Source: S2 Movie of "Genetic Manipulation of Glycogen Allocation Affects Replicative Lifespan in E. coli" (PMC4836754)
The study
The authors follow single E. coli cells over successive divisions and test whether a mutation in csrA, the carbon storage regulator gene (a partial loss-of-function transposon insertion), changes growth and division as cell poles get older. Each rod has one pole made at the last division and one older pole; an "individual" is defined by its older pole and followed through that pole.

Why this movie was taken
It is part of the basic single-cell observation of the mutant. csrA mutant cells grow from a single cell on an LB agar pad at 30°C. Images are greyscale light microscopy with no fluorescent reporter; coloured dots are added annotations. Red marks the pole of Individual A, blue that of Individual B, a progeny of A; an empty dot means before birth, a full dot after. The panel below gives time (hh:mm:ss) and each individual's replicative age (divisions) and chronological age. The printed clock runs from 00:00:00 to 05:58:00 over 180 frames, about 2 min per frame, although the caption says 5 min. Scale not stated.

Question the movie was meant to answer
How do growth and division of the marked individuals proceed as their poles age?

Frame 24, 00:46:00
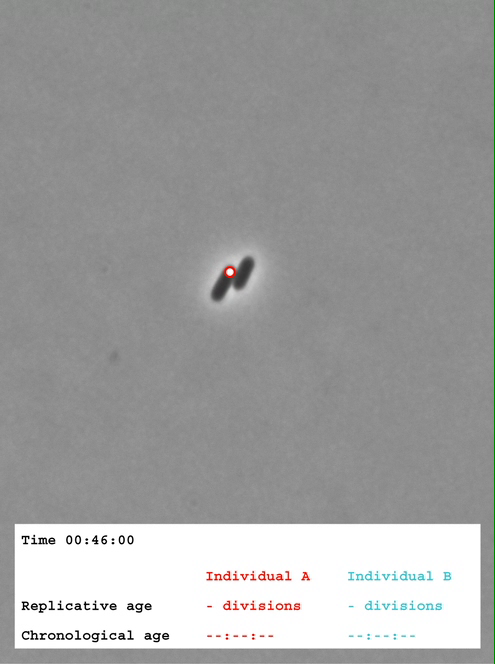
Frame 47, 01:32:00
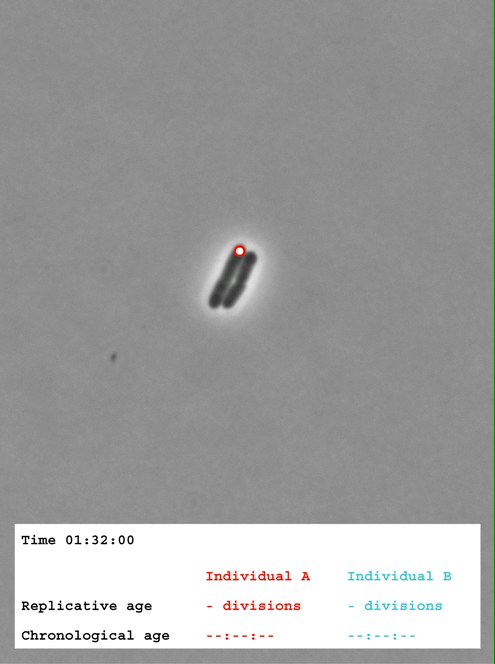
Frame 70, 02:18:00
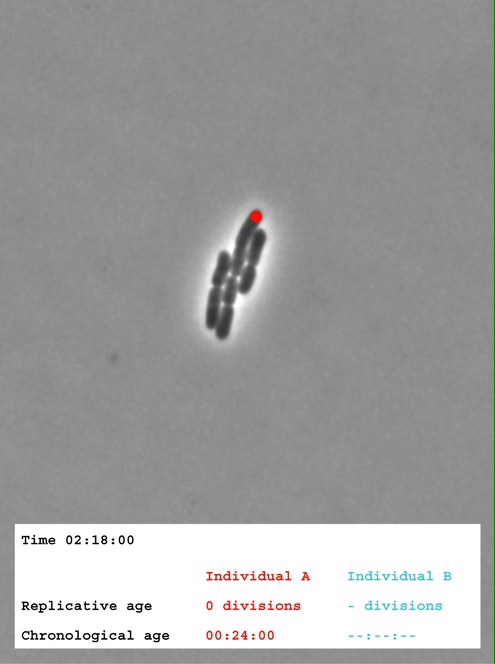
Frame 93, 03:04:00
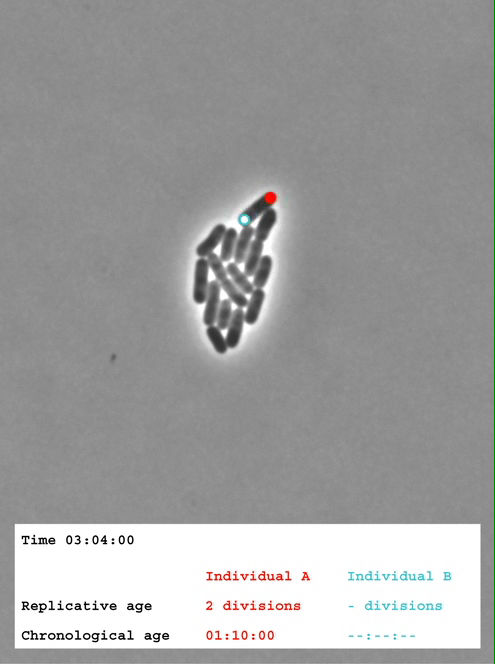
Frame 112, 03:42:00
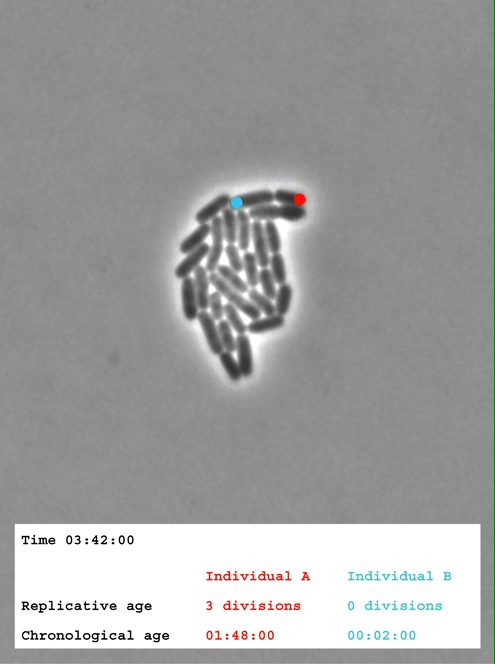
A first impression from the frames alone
Arrest may follow a founder cohort of poles rather than a fixed pole age. Frames: after the first split only four poles exist. The cells keeping three of them (A and both founder poles) clearly stop growing. The fourth, A's sister pole, lies in a rod that probably slows much later, though it is harder to follow. B's pole was built at 02:56, well into fast growth, and it passes both the division count and the chronological age at which A stalled. Inference: the shared factor may be origin in the inoculated cell or its slow first cycle, with glycogen, aggregates or lag damage carried over and held at the ends, rather than a pole-age counter reaching a limit. Age and cohort are confounded here because the cohort poles are also the oldest. The movie ends too early to show whether B's pole stops later.

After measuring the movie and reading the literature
Founder poles stop first, but later poles follow
In one csrA mutant colony, three of the four cell ends present after the first division sit on cells that stop growing, but in 15 of 15 growing csrA microchannels cell ends built later stopped too, so the founder cell's history is not needed to explain the arrest.

What could not be tested comes first: there is one agar colony, and no comparison of founders from stationary and growing cultures, so a small founder effect on timing stays open.

The first reader noticed that cells which stop growing carry the ends that existed just after the founder divided, and suggested that the founder's history matters rather than pole age. The pattern is real for three of four ends. Individual A and the two original founder ends sit on cells that elongate only 7-13% over 128-180 minutes, while the colony grew 2.4-fold in the last 52. The fourth end, A's twin from the same septum, divided once more at about 05:02, then gained 10% in 52 minutes.

As a cause, founder history fails. It predicts that later-built ends are spared. In csrA microchannels each bottom cell stops, its last septum gives the next cell a new end, and that cell stops in turn: nine of nine channels in S1 and six of six growing channels in S3. In S1 the delay, read by eye, has a median of about 195 minutes, close to A's 190, but it ranges threefold. Position at the closed channel end is a possible confounder; none of six populated wild-type channels displayed shows such a succession, although two had a slow bottom cell.

In the original movie two interior cells, picked for their darkness, have ends made at about 02:50 and 03:26 and slowed from about 05:00, when A's twin did. None of these three has gone long enough without dividing to meet the paper's rule for arrest, and one still gained 30%, having slowed at a younger age than the paper calls usual.

Individual B reaches a higher count than A only in the final frame. Counted from when its end was built it is 182 minutes old, short of A's 190.

The paper covers this. Figure 1B plots a csrA tree with exactly three arrested old-pole lineages whose timings match this movie to about ten minutes, so it is probably this colony. Figure 1C shows that last daughters live as long as mothers. Methods state an exponential inoculum and discard of the starting bottom cell. Glycogen at the old pole is the paper's mechanism, supported in wild type, but it is not visible here. Material carried at birth weakly predicts lifespan, which leaves room for a modest founder effect.

The founder pattern is most simply the oldest poles reaching the risky ages first.

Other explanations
1. Founder-cohort or lag-damage carry-over as the cause: about 2%. For: 3 of the 4 earliest poles stop first and the first cycle is slow. Against: later-built poles stop in 15 of 15 growing csrA channels; exponential inoculum; daughters equal mothers in Fig 1C.
2. Founder history as a modifier of timing: about 15%, compatible with the main explanation. For: GlgA-GFP at birth weakly predicts lifespan (rho = -0.29, S7 Fig); LL, a founder pole, stopped earliest. Against: LL's extra, unknown age explains that; untestable in one colony.
3. Fixed division counter: about 2%. Against: A and its same-septum sister differ by a division; Fig 1D is graded.
4. Crowding or local nutrient limitation: about 3%. For: S1 and S3 tiers build up from the closed channel end. Against: A, UR and LL stopped at the colony edge beside growing neighbours; 0 of 6 populated wild-type channels displayed show successive tiers, though that strain carries a GlgA-GFP plasmid and 2 of 6 had a slow bottom cell.
5. Annotation or imaging artefact: under 1%. The same tracking shows dividing neighbours.

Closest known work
Nearest, opened: PMC4836754, the source. Same arrest, tree plotted, founder poles excluded from the quantification. Nothing is left as new beyond an untested modest founder effect on timing.
PMC12706056 (opened, passages): wild-type glycogen builds up at the old pole generation by generation and pushes the nucleoid; cites the source for csrA. Same mechanism; differs in wild type and the shift to stationary phase, no founder-cohort arrest in the passages read.
PMC546039 (opened, passages): wild-type microcolonies from single cells; the first division is left out because founder pole identity is unknown, and growth falls with old-pole age. Same caution; differs in mild slowing.
PMC8858994 (not opened, abstract only): delayed regrowth after prolonged stationary phase with polar foci; carry-over after starvation, unlike the exponential inoculum here.

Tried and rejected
Automatic whole-colony segmentation over-split interior cells, so it was used only for seeded cells, with failed frames ignored. B as having outlived A was rejected on pole-construction time. The f130 colony area and truncated sister lengths were discarded. P1 and P2 division counts are approximate. Wild-type S4 was checked by kymograph only, in 8 of 12 channels. No calls remained to track every interior cell, plot the remaining wild-type channels or open the other figures.

